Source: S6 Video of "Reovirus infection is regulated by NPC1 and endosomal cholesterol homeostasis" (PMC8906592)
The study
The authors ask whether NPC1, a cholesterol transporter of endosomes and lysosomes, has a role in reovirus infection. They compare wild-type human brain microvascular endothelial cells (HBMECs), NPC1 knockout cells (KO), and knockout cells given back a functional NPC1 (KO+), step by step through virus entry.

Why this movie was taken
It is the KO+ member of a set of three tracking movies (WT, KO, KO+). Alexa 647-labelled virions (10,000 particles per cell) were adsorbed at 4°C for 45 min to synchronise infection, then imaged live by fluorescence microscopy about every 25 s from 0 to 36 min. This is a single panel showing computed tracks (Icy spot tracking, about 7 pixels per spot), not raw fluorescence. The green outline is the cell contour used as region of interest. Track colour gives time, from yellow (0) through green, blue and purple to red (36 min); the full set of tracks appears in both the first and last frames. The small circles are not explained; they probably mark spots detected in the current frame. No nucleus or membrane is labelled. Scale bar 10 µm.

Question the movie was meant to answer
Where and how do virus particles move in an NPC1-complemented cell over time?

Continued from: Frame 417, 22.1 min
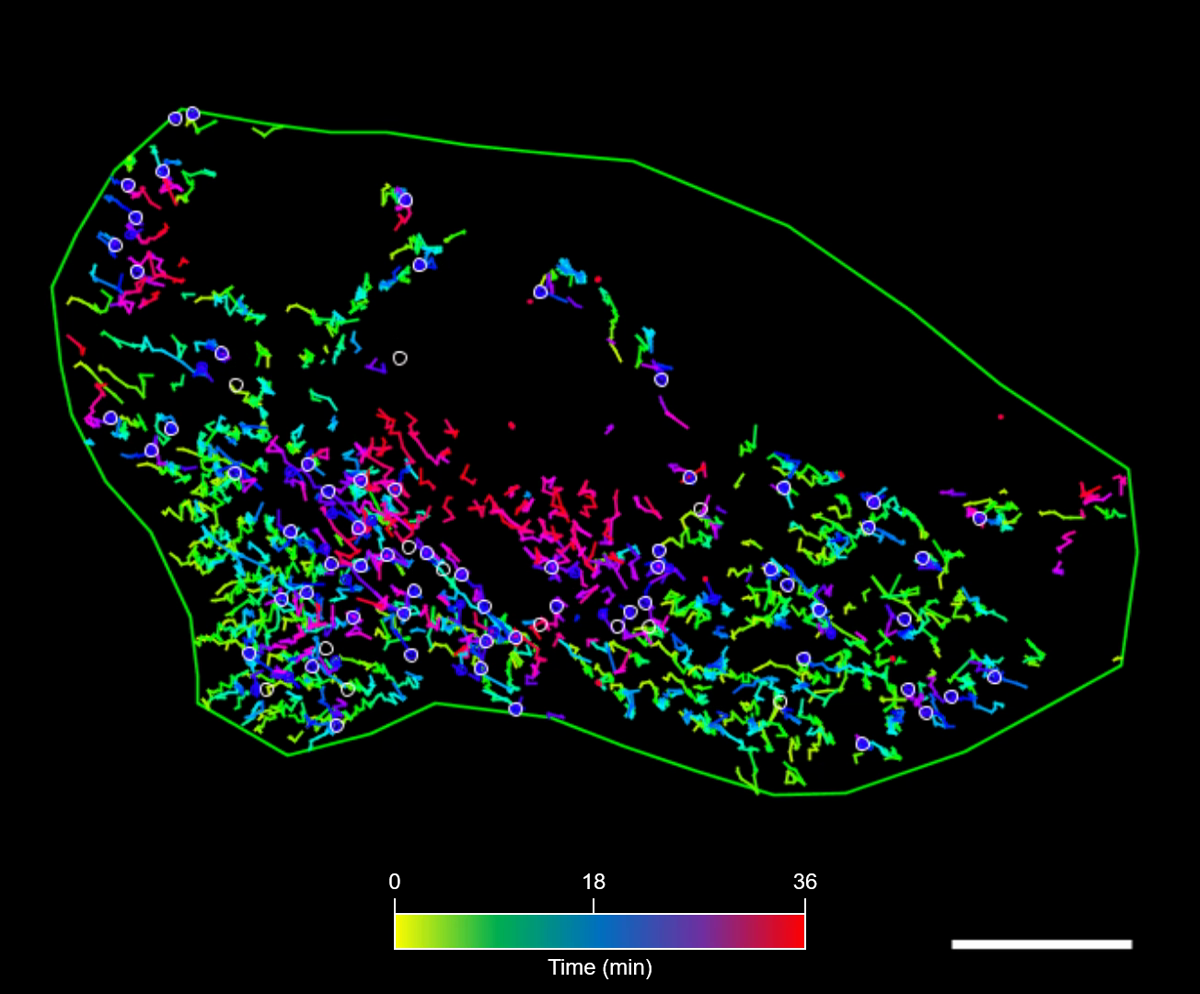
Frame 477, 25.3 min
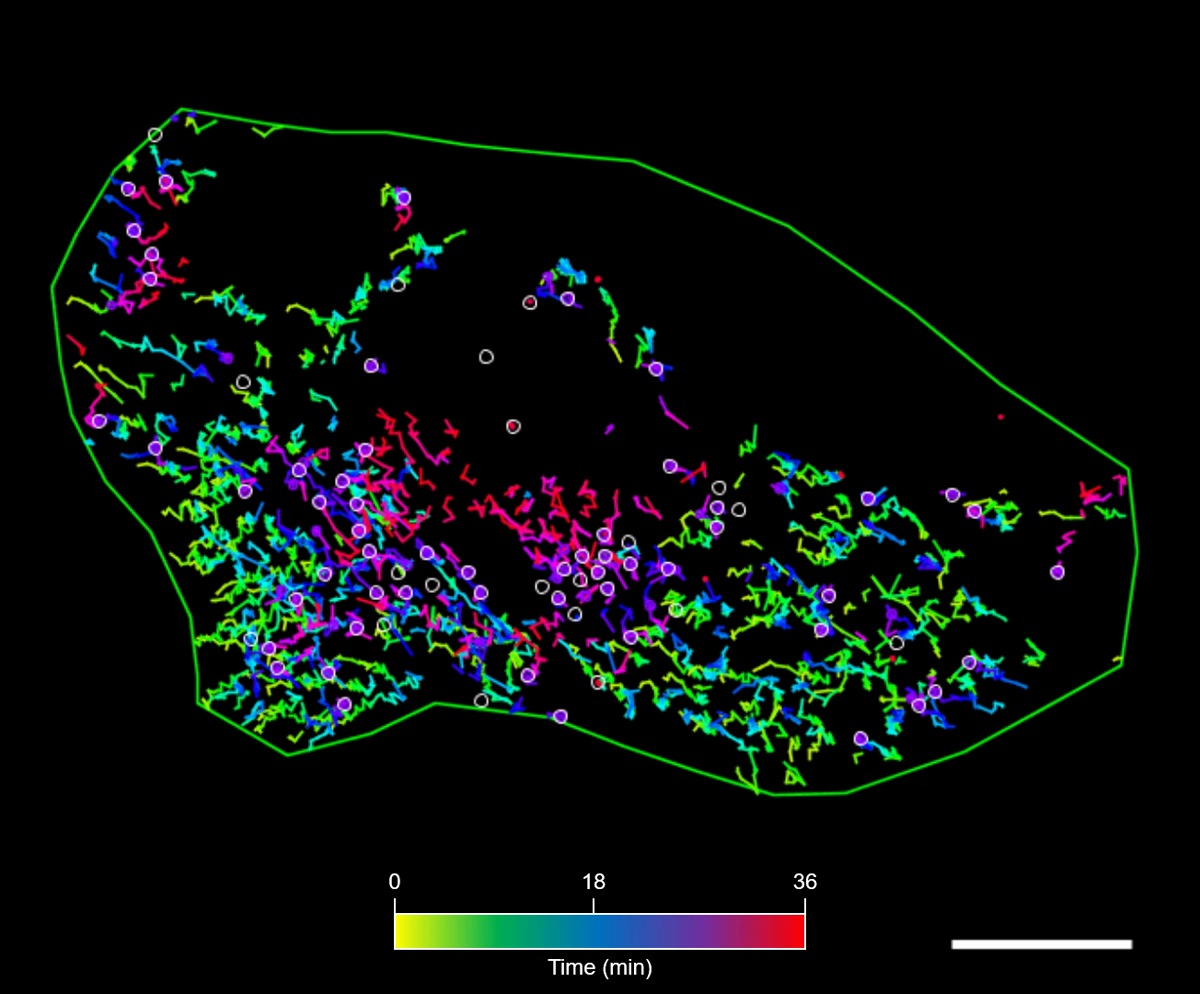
Reovirus from the other lobe is now mostly gathered at the cell centre. In the raw recording of this cell, the inner patch beside that lobe grows from about 31 to 47% of the virion fluorescence, while the lobe's lower part falls from 13 to 4%. Circled detections resolve the patch late: the part of the late-track zone there holds several by 23.7 min and about a dozen by 25.3 min, its inner edge advancing roughly 1 µm toward the track-poor area. Peripheral loss with sustained central gain fits virion-carrying endosomes moving inward, probably by dynein on microtubules, and slowing where late endosomes usually collect near the nucleus.

A crowd of detections near the bridge at 22.6 min has largely dispersed by 23.2 min. It may have supplied the central group, but no continuous tracks join them, and focus changes remain possible.

Delivery is not synchronous: some virions at the other lobe's outer end creep only about 0.5-1.5 µm inward. Several marks at the denser lobe's far margin lie on a separate rounded cell and do not count as stragglers. Detections over the track-poor area still lack paths leading there.

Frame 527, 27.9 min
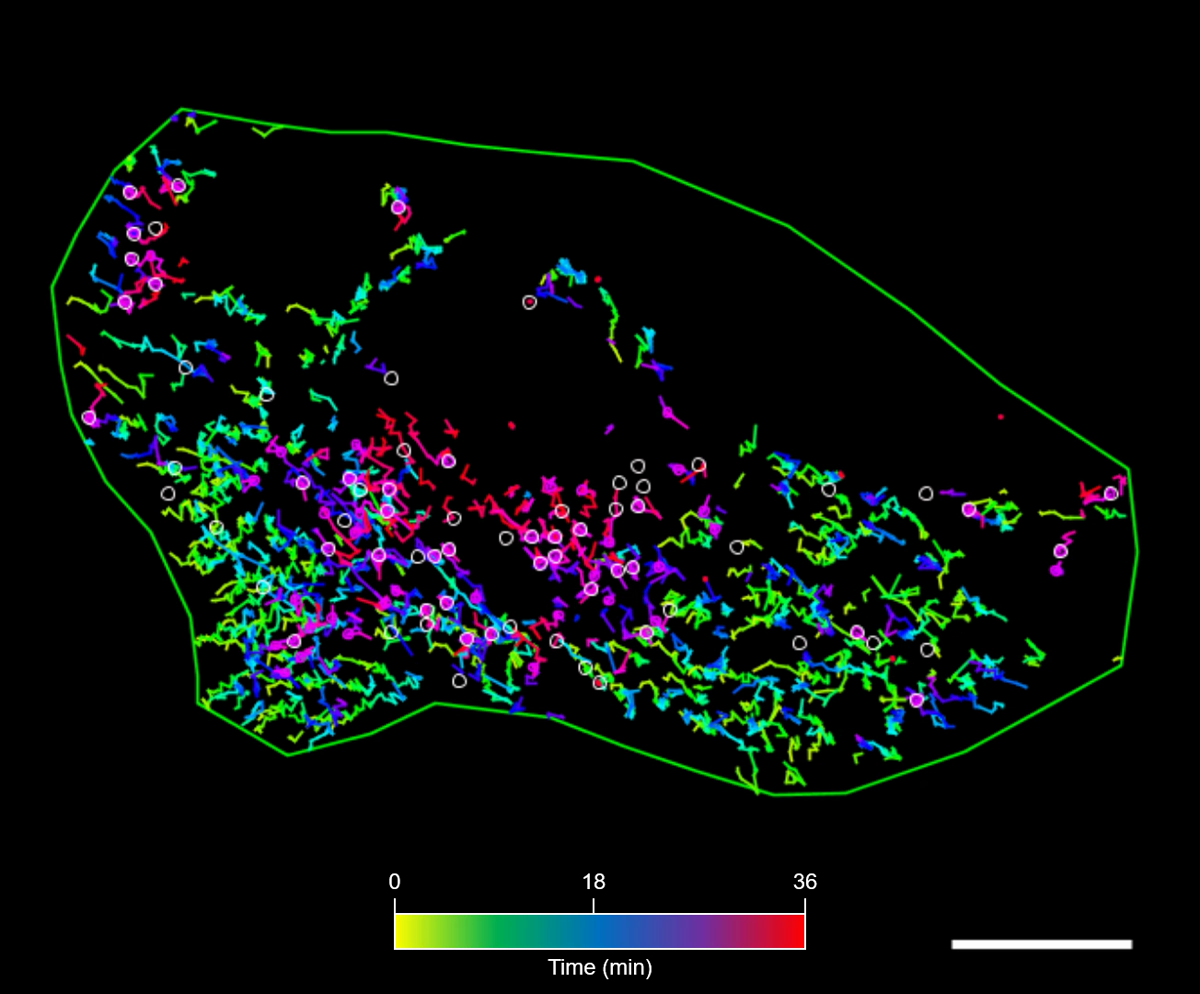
Reovirus keeps accumulating at the cell centre and the gathered group pushes further inward. Beside the other lobe, the group's tracked inner edge advances about 1.5 µm toward the track-poor area, mostly after 26.2 min, while the group spreads toward the denser lobe. Brightfield landmarks of the cell move less than about 0.5 µm, so whole-cell drift is a poor explanation. Virions in perinuclear endosomes, probably drawn in by dynein against opposing motors, would move this slowly.

The denser lobe's outer part falls further, from about 11 to 6% of the virion fluorescence in the raw recording, while its inner side also gains detections toward the centre. Its lower part appears to empty at 27.9 min, but many track positions there lack circles, so part of that loss is probably missed detection rather than departure. The deepest detections at the central border are untracked and new, so they remain uncertain.

Movement toward the centre persists with NPC1 restored, but this cell alone cannot show that NPC1 is required.

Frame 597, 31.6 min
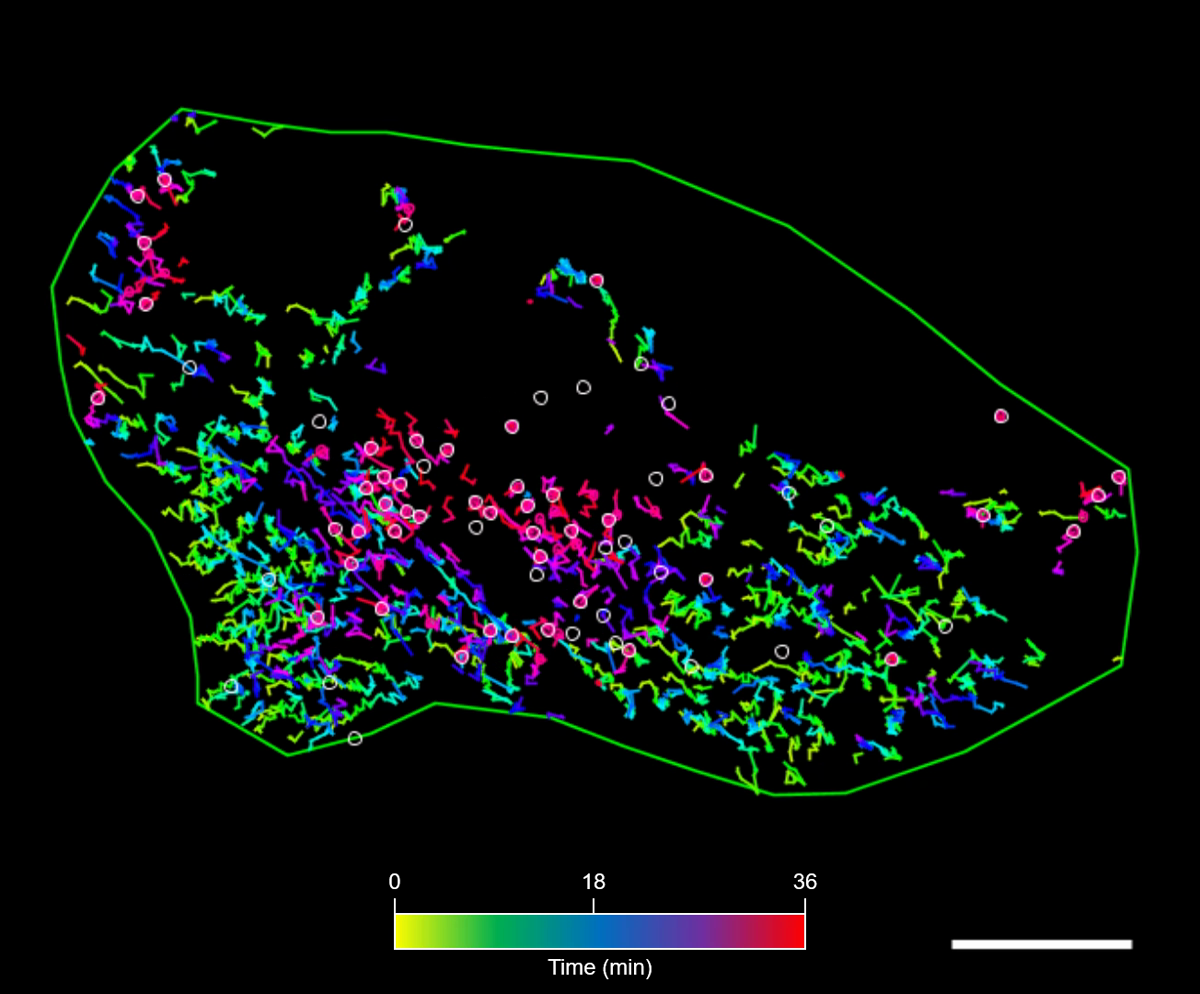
Reovirus virions keep gathering at the cell centre, and denser-lobe particles now join more clearly. Beside the other lobe the central group persists throughout and spreads about 1-2 µm toward the denser lobe, although its inner edge hardly advances after 28.6 min. Brightfield landmarks of the cell move only about 0.2-0.6 µm, so drift cannot explain that spread. In the raw recording the group has become two bright masses flanking the cell centre, too dense to resolve into virions, and the outer parts of both lobes hold about 5% or less of the signal each. Perinuclear endosomes, probably held near the centre by dynein while still jostled by opposing motors, would behave this way.

In the denser lobe's lower part about ten detections are present at 28.6-30.4 min. It thins by 31.6 min as a tighter group forms on the lobe's central side. That fits delivery, but the final tightening is abrupt and missed detections could contribute.

A mark over the track-poor area recurs at exactly one spot. The cell has drifted about 3 µm beneath it since the start, and the spot is bright throughout the raw recording, so it belongs to the camera image and is not a virion or a sign of nuclear entry.

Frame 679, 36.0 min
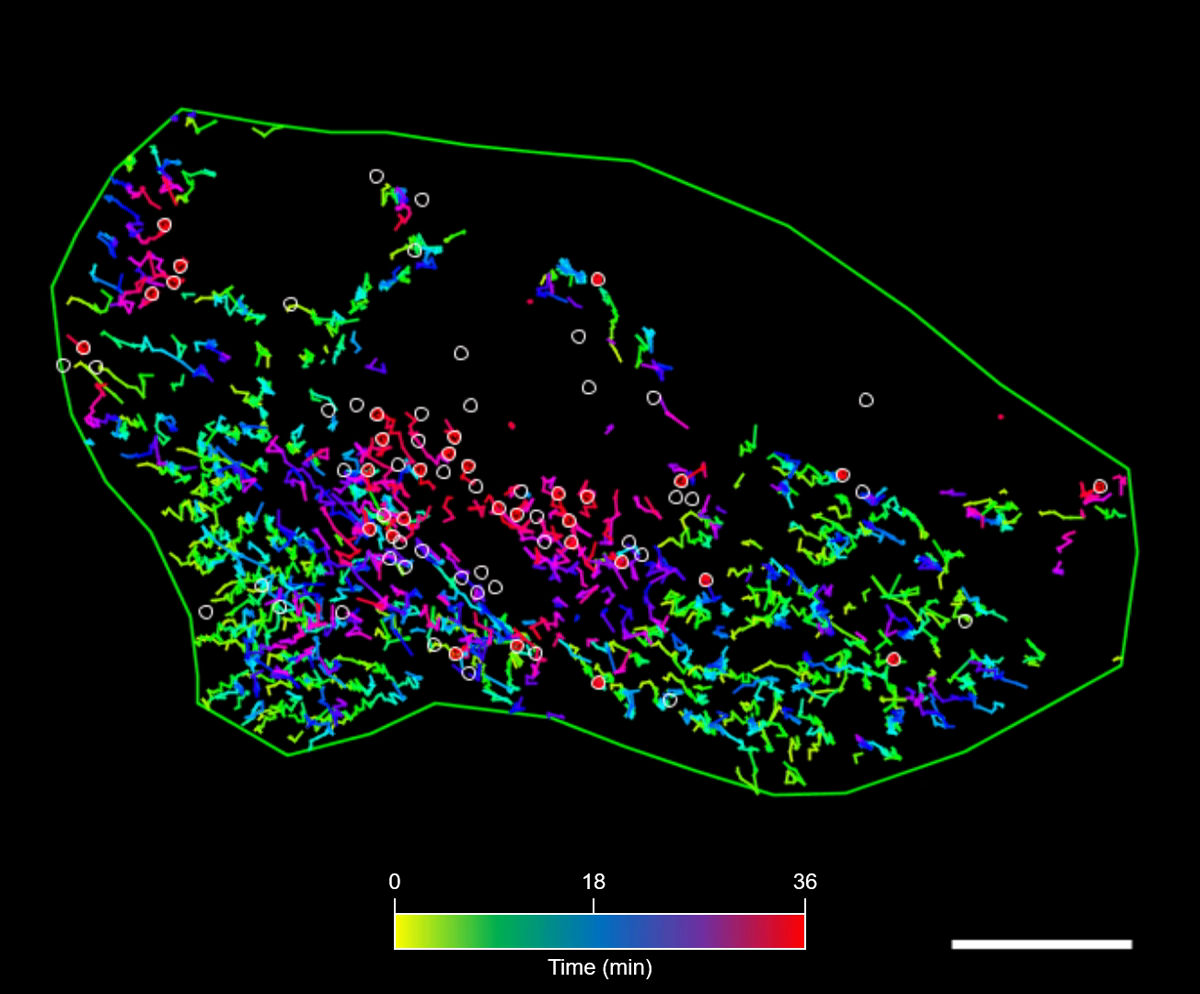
Reovirus virions end the movie as a nearly continuous arc along the border of the track-poor area. The denser lobe's inner group extends about 1.5 µm toward that area, mostly by 33.8 min, and virions then link it to the group beside the other lobe, whose inner edge stays put. In the raw recording the two bright masses join into one band roughly 20 µm long, and the outer parts of both lobes hold about 2% or less of the signal each. Delivery to perinuclear endosomes that stop at the nuclear edge would produce this, though no nucleus or endosome is labelled.

Few of the remaining peripheral marks are good evidence of delayed entry. Two in the other lobe and one opposite keep almost the same positions because they sit on spots fixed in the camera image, and about four at the denser lobe's far margin lie on the separate rounded cell. The recurrent mark over the track-poor area is likewise a fixed image spot. A few other marginal particles could be late or stuck outside.

Overall, virions first wandered at the periphery, then drew inward from the denser lobe and later from the other, and gathered centrally. NPC1-restored cells thus permit inward transport; wild-type and knockout comparisons must show whether NPC1 matters for it, and core escape remains untested here.

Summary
Reovirus virions bind the cell surface, are taken up into endosomes and, in other work, are carried inward by dynein along microtubules to compartments where proteases uncoat them [PMC7065821]. Here only labelled capsids were tracked, so uptake and endosomes are inferred. The raw fluorescence and brightfield recording of the same cell shows what the tracks alone leave unclear.

At 0 min virions lay scattered through both lobes and along the margins. For about 8 min they made sub-micrometre moves, much of it shared drift, with no clear net inward motion. The denser lobe then shifted first: its inner side rose from about 15% of the cell's virion fluorescence at 7 min to 28% at 14.5 min and 43% at 18.8 min, as its outer part fell from 37 to 15%. The other lobe followed, mainly from about 19 to 25 min. By 36 min virions formed one band along the track-poor area, probably the nuclear edge, and both lobes were nearly empty. Dynein-driven endosomes that stop near the nucleus would explain this. These are label times. The recording's clock places the 18.8 and 25.3 min frames at 14.2 and 18.9 min, because its steps lengthen from 23 to 60 s after 20 min.

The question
Where virions go is clear: from the scattered periphery (0.0 and 4.9 min), through an early inward shift in one lobe (14.5 and 18.8 min) and then the other (22.1 min), to a band beside the presumed nucleus (36.0 min). How they move is less clear. Tracks are short and broken, few particles can be followed from margin to centre, and neither endosomes, microtubules nor the nucleus is labelled. The movie shows inward redistribution in one NPC1-complemented cell. The companion knockout cell also gathers its detections centrally, to a similar degree by the end, so this pair gives no sign that NPC1 is needed for inward transport, though one cell each cannot settle it. Uncoating and core escape need other assays.

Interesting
1. Detections fall from about 140 to 75, mostly before 19 min, yet virions are not simply lost. In the other lobe they halve by about 12 min while its fluorescence falls only about a quarter and typical spots brighten, and the cell's total signal later rises well above its starting value. Virions probably gather in shared endosomes that the tracker cannot resolve. The late rise could be focus, a display change, or dye unquenching as capsids come apart. Confidence is fairly high for merging, low for the cause of the rise. Z-stacks with per-spot intensity would test both.

2. The final band occupies only one side of the track-poor area. The centrosome may lie there, or the band may reflect where most virions bound; the outline also runs past the visible cell edge on the empty side. Confidence in the asymmetry is high, in a centrosomal cause low. Labelling nucleus, centrosome and late endosomes, and depolymerising microtubules, would separate these.

3. The two lobes deliver several minutes apart, the denser one first. Uptake or the microtubule layout may differ between them, or the rounded cell resting on the other lobe may delay virions there. Many apparent late stragglers are not evidence of slow entry, since they lie on a second rounded cell or on fixed image spots. Confidence in the order is high, in its cause low. An acid-sensitive dye would show whether uptake or transport sets the delay.

